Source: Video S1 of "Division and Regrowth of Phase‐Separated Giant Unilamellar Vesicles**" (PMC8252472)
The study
The authors make giant unilamellar vesicles (GUVs), micron-sized compartments enclosed by one lipid bilayer, whose membrane is separated into a liquid-disordered (ld) and a liquid-ordered (lo) phase. They change the osmolarity outside the vesicles and compare vesicle shape with a geometrical model. No living cells are filmed.

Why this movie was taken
It sets the model beside experiment. After a title card, an animation shows the shapes the model predicts as the ratio of outer to initial osmolarity increases. Two independent confocal fluorescence time series of phase-separated GUVs follow. The membrane is 27.125 % DOPC, 24.75 % cholesterol, 37.125 % DPPC, 10 % cardiolipin and 1 % LissRhod PE. The observation chamber is unsealed, so water can evaporate, which raises the outer osmolarity. LissRhod PE marks the ld phase (red in the frames); 6-FAM-labelled cholesterol-tagged DNA marks the lo phase (green). A clock in minutes is printed, reading 19:40 min in the last usable frame; frame interval not stated. Scale bar 10 µm.

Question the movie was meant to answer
How, if at all, does the shape of a two-phase vesicle change as outer osmolarity rises, and how does this compare with the model?

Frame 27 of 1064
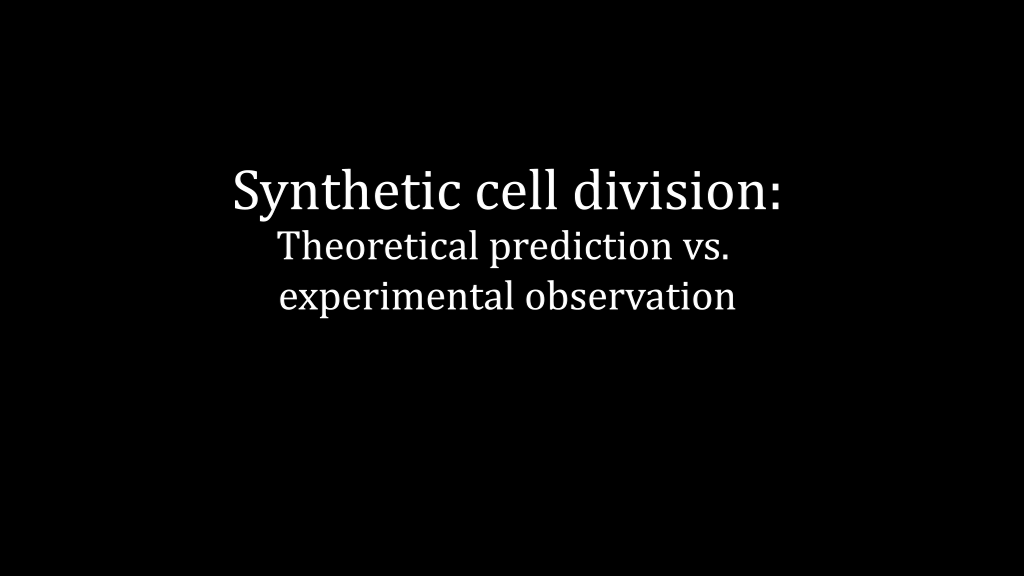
The system is a giant vesicle, one lipid bilayer closed around an aqueous lumen, with no cytoskeleton or division proteins. Its lipids demix: saturated DPPC packs with cholesterol into a liquid-ordered (lo) phase, while unsaturated DOPC, probably with most of the cardiolipin, forms the liquid-disordered (ld) phase. LissRhod PE reports the ld phase and the cholesterol-tagged 6-FAM DNA the lo phase. Where the phases meet, mismatched lipid packing costs energy along the boundary, a line tension that favours a shorter boundary.

In a taut, nearly spherical vesicle, the enclosed volume resists that shortening. Water crosses the bilayer far faster than most solutes, so as evaporation concentrates the outside, water should leave while membrane area stays nearly constant. The excess area would let line tension narrow the boundary into a neck between two lobes. The experiment asks whether real vesicles follow the shapes that geometry predicts for each osmolarity ratio, and how far the neck closes. Line tension alone need not cut it, since scission also requires the bilayer to remodel.

No vesicle is visible yet: the title card announces "synthetic cell division", prediction against observation, so its starting shape and phase pattern remain unknown and division is so far only the authors' framing.

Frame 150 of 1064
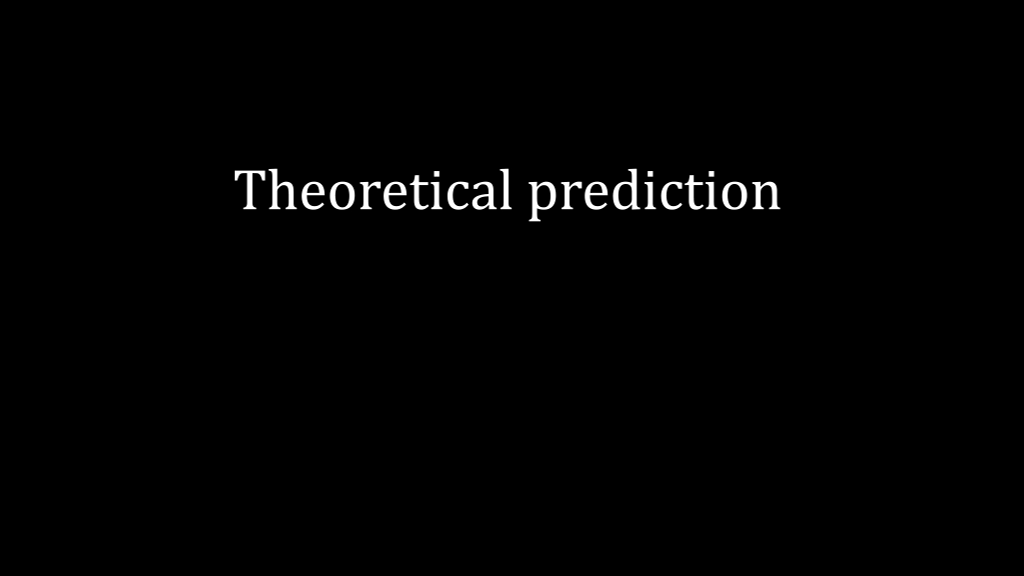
No vesicle has been shown yet, so nothing is known about how the membrane behaves. The card only announces the theoretical prediction, and the shapes that follow it will be calculated rather than observed.

A model driven by the osmolarity ratio probably treats the vesicle as osmotically balanced at every step. If the solutes stay inside, the lumen shrinks in inverse proportion to that ratio, while each phase keeps its membrane area. Such a model gives a shape for each ratio but says nothing about how quickly a real vesicle reaches it. Solute leakage, or membrane lost into tubes or buds, would make a real vesicle depart from the prediction.

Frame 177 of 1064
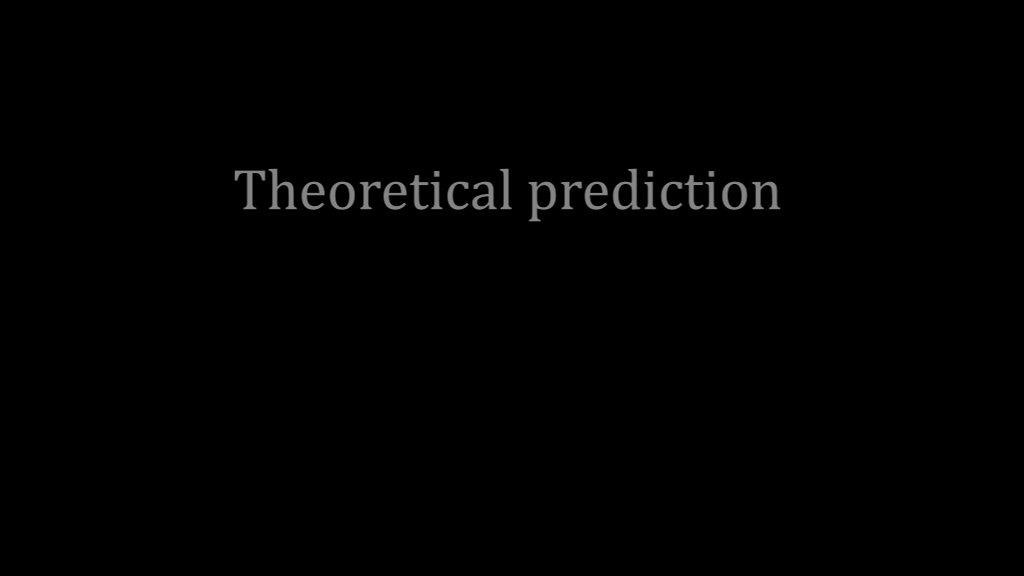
The vesicle system still has not appeared: only the prediction card fades, so there is no evidence yet about phase pattern, neck or water loss.

Geometry alone does give a benchmark for the coming animation. If a spherical vesicle keeps its membrane area and its solutes, and its two phases have equal areas, turning it into two touching spheres takes a volume drop to about 71 %, which is an osmolarity ratio near 1.41. Unequal phases need less water loss, because one large and one small sphere together enclose more volume than two equal ones of the same total area. The phase area ratio should therefore set how much osmotic change is needed to close the neck. This is my estimate, not something the movie has shown.

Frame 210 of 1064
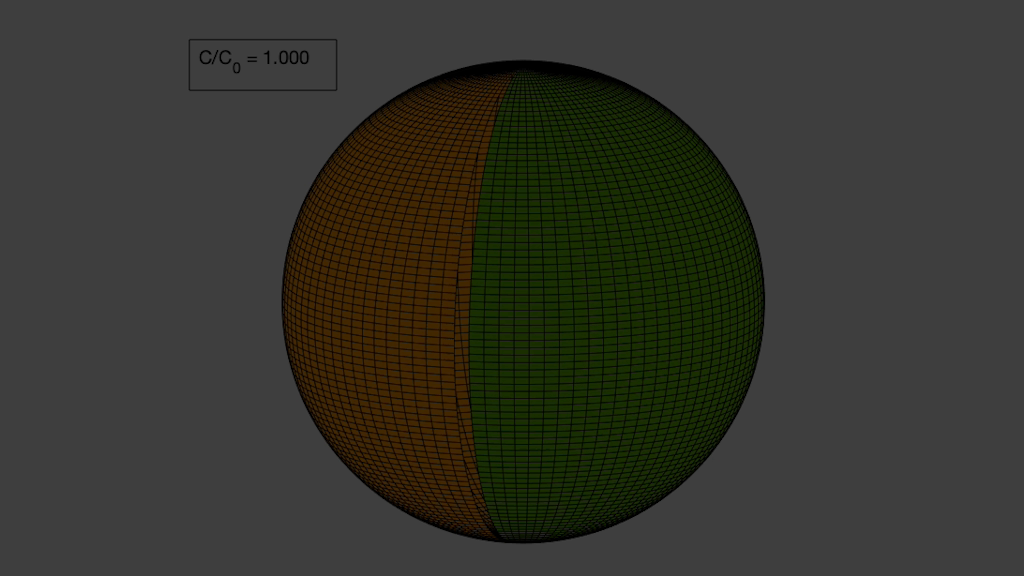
The modelled vesicle starts at osmotic balance, with C/C0 = 1.000, as a sphere fully coarsened into one domain of each phase, presumably ld and lo as in the real membrane. A sphere holds the most volume for its area, so no spare membrane is available. The boundary therefore runs almost around the equator with no neck: line tension would favour a shorter boundary, but constricting it would require the membrane to stretch or water to leave. Osmotic water loss is thus the permissive step, with line tension acting on the slack it creates.

The two domains cover roughly equal areas, as far as this oblique view allows, so the near-equal case applies and my estimate of neck closure near a ratio of 1.41 becomes a direct test of the animation. This is a calculated starting state, not a measurement. Real vesicles could start with some excess area or with several domains, and would then begin from a different shape.

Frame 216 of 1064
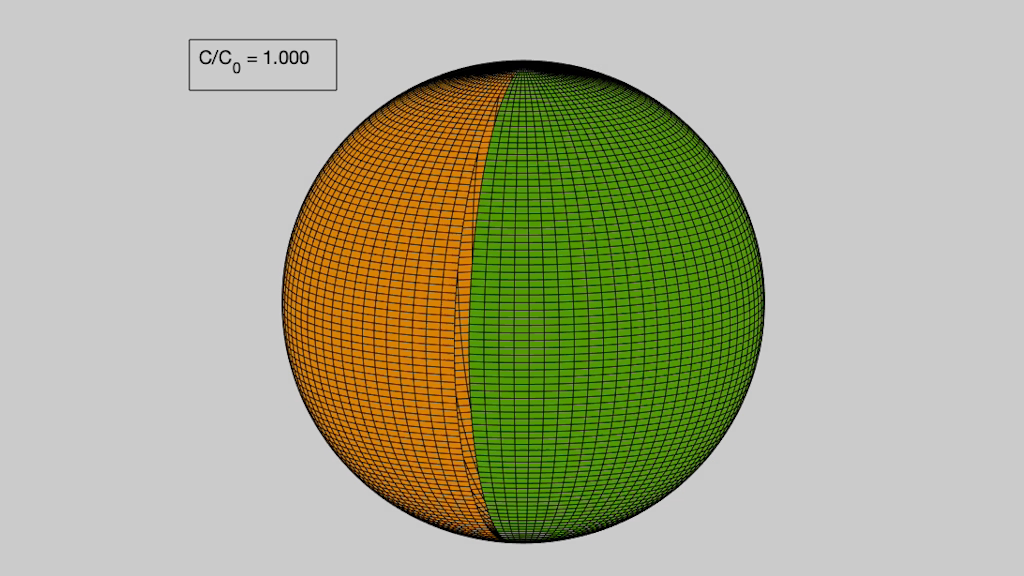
The modelled vesicle has not changed: C/C0 is still 1.000, the outline remains round and the phase boundary keeps its full width with no kink or neck. Only the animation has faded in, so no osmotic response has been shown.

Equal-area geometry lets me sharpen what to expect. If each phase forms a spherical cap of fixed area, the sphere sits at the maximum of enclosed volume, so the first shape changes cost very little volume. Constriction should therefore begin steeply: by my estimate, a ratio of only 1.05 would already narrow the neck to about 80% of its starting radius, while complete closure would still need about 1.41. A real vesicle with taut, nearly spherical membrane could thus respond visibly to slight evaporation, provided line tension overcomes the bending cost of pinching the boundary.

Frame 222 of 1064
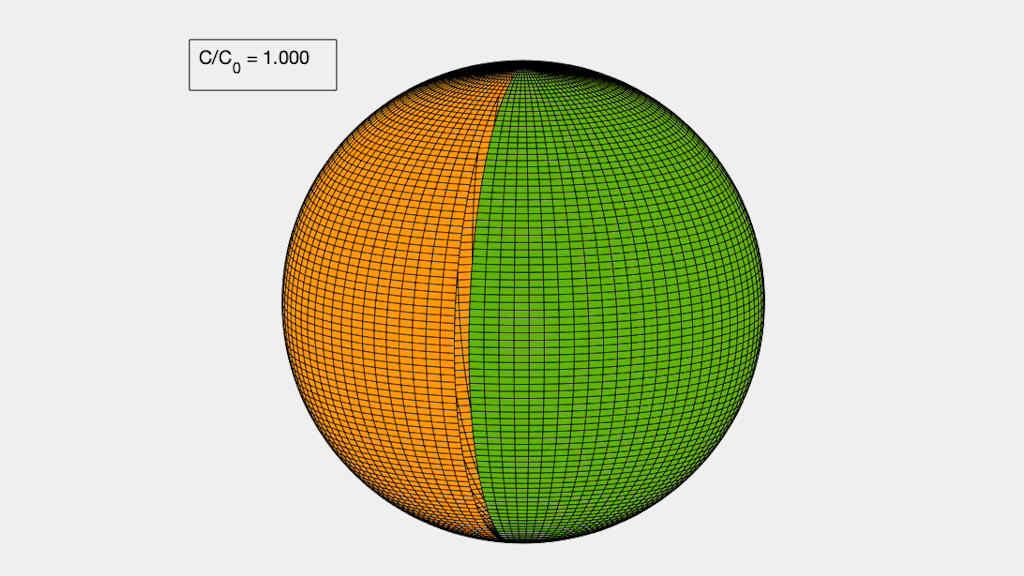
The modelled vesicle is still at osmotic balance and has not responded. C/C0 stays at 1.000, the outline remains a full sphere, and the boundary between the two phases keeps its width and position. Only the fade-in finished.

This still tells us nothing about rates, because the model's variable is the osmolarity ratio rather than time. With no water lost, a sphere of fixed area and volume has no other shape available, so line tension alone cannot narrow the boundary. A real vesicle could differ here: thermal undulations store some hidden area, and a slightly deflated vesicle would already have slack, so it might show a shallow waist before any evaporation. The prediction of steep early constriction remains untested until the ratio rises.

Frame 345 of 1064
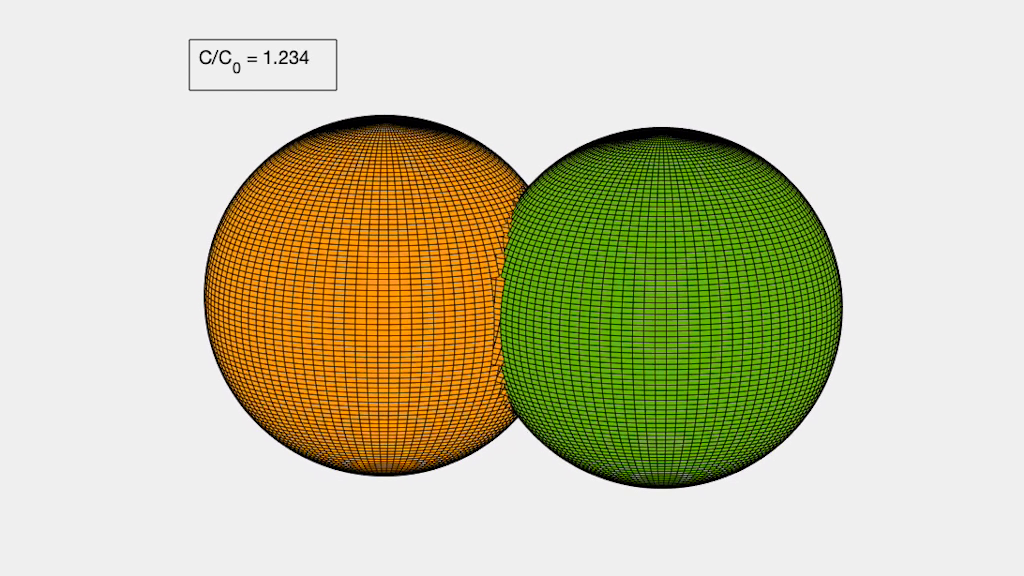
The modelled vesicle turns its lost volume into a neck, and neither domain disappears. C/C0 climbs from 1.000 to 1.234, which implies about 19% of the water has left if solutes stay inside. The single sphere becomes two rounded, nearly equal lobes, one per phase, joined at the phase boundary. The neck narrows to roughly 84% of its starting radius at 1.031 and to just under half at 1.234. Each lobe's radius is now about 75% of the original sphere's.

These values closely match my fixed-area, equal-cap estimate, so the predicted steep early constriction holds for the model. The boundary, and so its line-tension energy, has roughly halved. The lobes meet at a sharp crease, suggesting that bending stiffness is ignored; a real bilayer should form a smoother neck. The lobes still share an open neck. The same geometry predicts that narrowing steepens again as the ratio nears 1.41, but this remains calculation, not vesicle behaviour.

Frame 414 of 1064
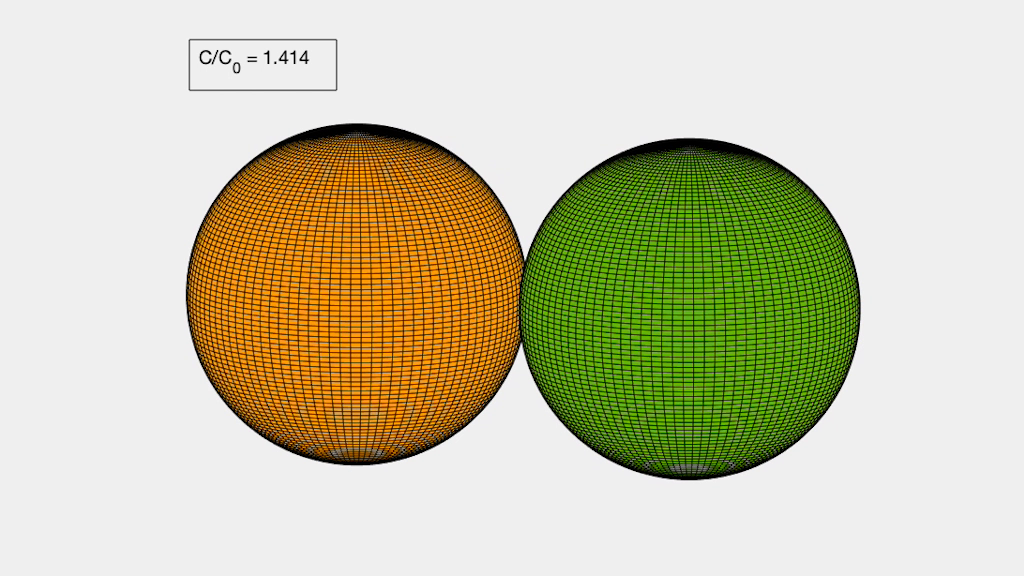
The modelled vesicle reaches the geometric limit of constriction: each phase is now a nearly complete sphere, and the boundary shrinks essentially to a point. Lobe radius falls only slightly, from about 75% to 71% of the original, while the neck closes; the slight remaining overlap fits two touching spheres seen obliquely. Closure comes at C/C0 = 1.414, or √2, confirming my equal-area estimate and implying about 29% water loss.

Narrowing does steepen per unit of osmolarity: by the same geometry, the neck still has about 16% of its starting radius at 1.388, yet the last 0.026 closes it. The ratio's slower rise near the end is a choice of animation steps, not kinetics.

Losing the boundary would remove essentially all line-tension energy, but touching is not scission. A real bilayer would probably retain a thin neck held open by bending resistance, and cutting it requires membrane remodelling, which this geometry does not describe.

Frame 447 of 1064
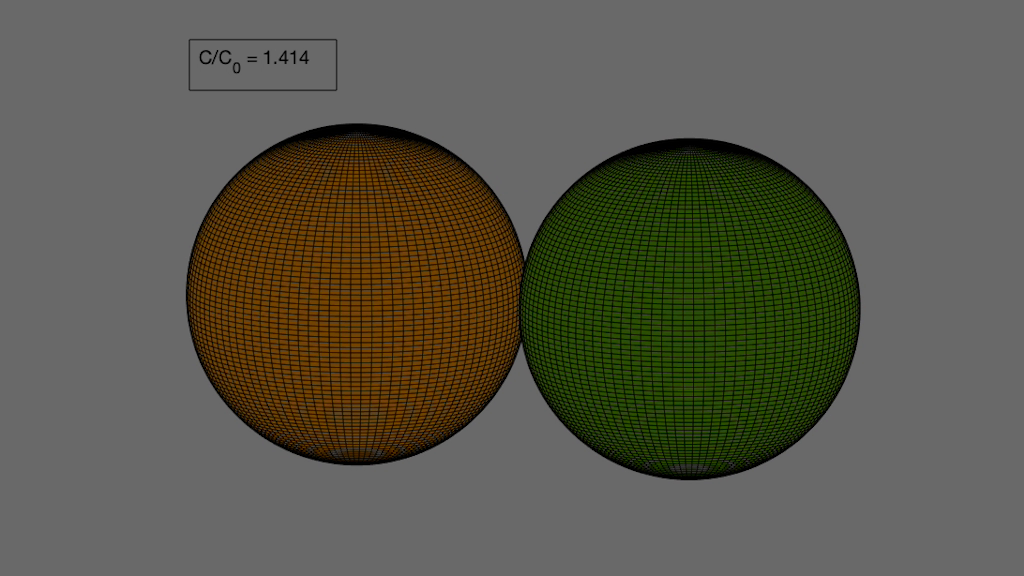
The modelled vesicle stays at its end state: two nearly complete spheres, one per phase, touching at C/C0 = 1.414 while the animation fades out. The lobes neither shrink nor move apart, so the prediction ends at neck closure, and separation is not part of what is shown.

This limit follows from the geometry. Once the boundary has shrunk to a point, line tension has nothing left to shorten, and two full spheres already hold the most volume their separate membrane areas allow. In a real vesicle, further water loss would therefore probably leave the lobes slack and deformed, or push spare membrane into tubes or buds.

For the vesicles to come, a narrowing waist at the ld/lo boundary would support the model. Claiming division needs more, such as the lobes drifting apart independently, because a thin neck can lie outside the confocal plane or below its resolution.

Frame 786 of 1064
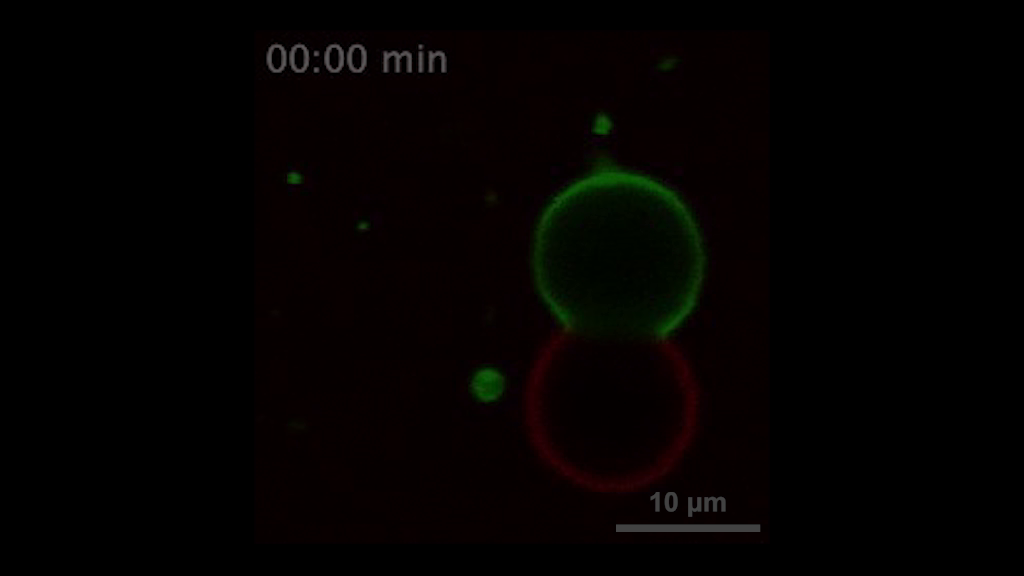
Two real vesicles now carry the test. The first starts at 00:00 as an almost perfect two-phase sphere about 14.5 µm across, its DNA-marked lo cap somewhat larger than its LissRhod PE-marked ld cap. A waist forms at the ld/lo boundary and narrows slowly, to about 12.7 µm at 08:40, 11.2 µm at 20:20 and 9.2 µm at 29:20, while both caps stay rounded. That fits line tension using membrane freed by water loss, but the shape at 29:20 corresponds to C/C0 of only about 1.13.

The last stage leaves this slow path. The neck drops to about 6 µm at 30:00 and to nearly a point by 30:40. At 30:00 the lo lobe trails a membrane tube from its far side, just after a small two-phase vesicle met it, so a pull or local flow probably helped; slow evaporation alone should not be so abrupt. The ld lobe stretches into a teardrop until 31:20, then rounds up as long ld threads appear in its lumen by 33:00. They probably store slack membrane, as inward tubes do in other charged vesicles concentrated by evaporation (PMC6081385); the model's smooth spheres have no such store. The lobes still touch, so scission is unproven.

The second vesicle is already constricted when its clock starts: lobes about 11.5 µm across and a neck about 6.5 µm, near C/C0 = 1.26 by equal-cap geometry. The source of that slack was not filmed.

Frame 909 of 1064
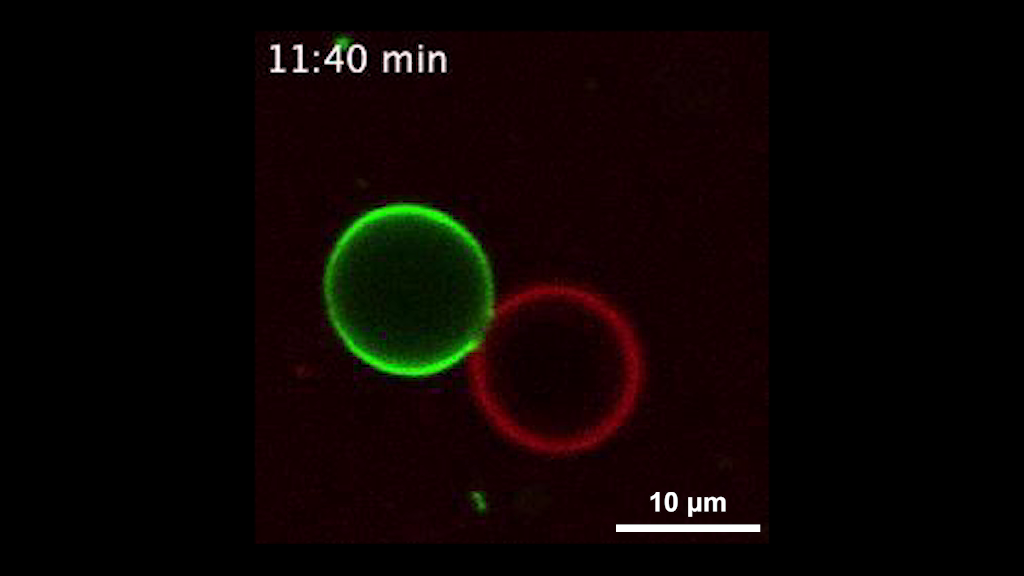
The second vesicle appears to be losing water, and line tension converts the freed membrane into a tighter neck. The waist between the DNA-marked lo lobe and the LissRhod PE-marked ld lobe falls from about 6.5 µm to just over 5 µm by 05:00, about 3 µm by 07:20 and roughly 2 µm by 11:40, while both lobes keep nearly the same size and round outline. That matches two caps of fixed area. By my geometry, C/C0 rises from about 1.26 to about 1.39, so an extra 10% or so in outer osmolarity is enough, and evaporation could plausibly supply it.

The fastest narrowing falls between 05:00 and 07:20, though a slightly off-axis section could exaggerate it. This vesicle thus closes gradually, without the sudden jump of the first.

A DNA-bearing bud or attached vesicle about 2 µm across sits on the lo lobe and is last clear at 05:50; its fate is unknown. Its area is only about 2% of the whole membrane, so losing it would barely disturb the fixed-area assumption. A large DNA-rich vesicle drifts past between about 00:50 and 03:30 without visibly merging.

The lobes tumble but stay together, so they are not separate. The stronger haze inside the lo lobe is probably out-of-focus membrane and does not show sealed lumens.

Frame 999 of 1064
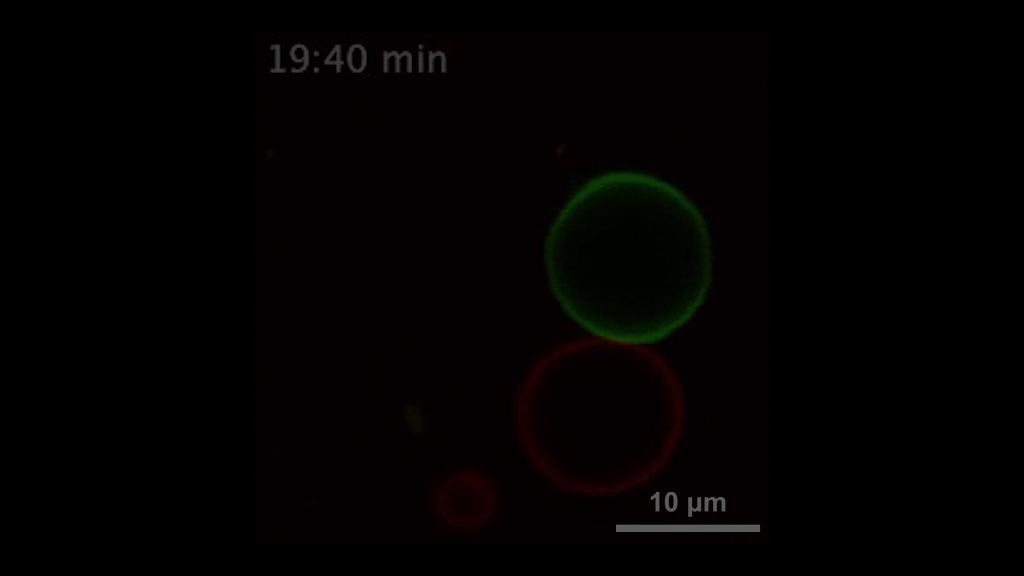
The vesicle reaches the model's end shape: two nearly complete spheres, one DNA-marked lo and one LissRhod PE-marked ld, with no open neck left in this section. At 11:40 the lumens still appear to meet through a gap of about 2 µm. By about 13:20 the lo membrane seems to run across the junction, and from about 15:00 the two signals overlap along it. Continued water loss has probably let line tension shrink the boundary to nearly a point, close to C/C0 = 1.41, although osmolarity was not measured here.

The lobes, about 11 µm across, drift and turn as a pair, so scission is unproven. A thin tether or out-of-plane neck could hold them, or separate spheres could adhere, which would also explain the flattened contact. The ld lobe ends roughly a tenth shorter along the pair's axis than across it, perhaps because water loss past closure leaves it slack. Unlike the first vesicle, it shows no internal ld threads. A DNA-marked body and an ld body drift past side by side between about 16:50 and 18:30, and a small ld vesicle follows; neither was seen to bud from this pair.

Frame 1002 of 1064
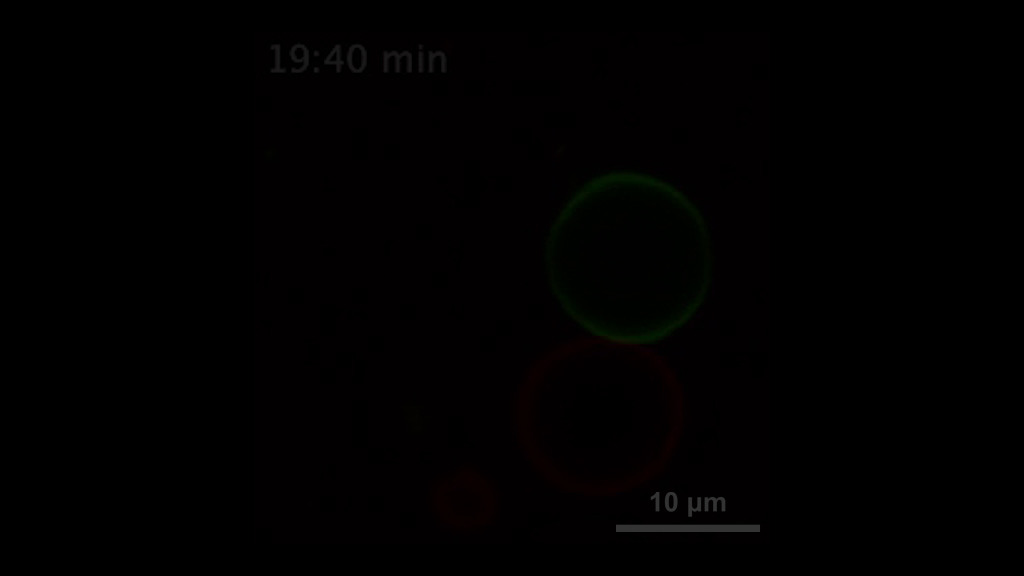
The paired lobes have not changed: the clock stays at 19:40 and the dimming is only the movie fading out, so it is not bleaching or marker loss. The lo and ld lobes still touch, which leaves neck closure supported and scission unproven.

Each lobe still carries essentially one marker around its whole rim, so the phases have stayed demixed to the end. At about 11.5 µm each, the lobes have nearly equal membrane areas, equivalent to a single sphere about 16 µm across. That supports using the equal-area case and its limit near 1.41 for this vesicle, although its osmolarity ratio was not measured.

This sorting also has a cost. If the lobes did separate, each daughter would be nearly single-phase, with little or no boundary left to drive another constriction. A second round would probably require new lipids of the missing phase, as well as more membrane area.

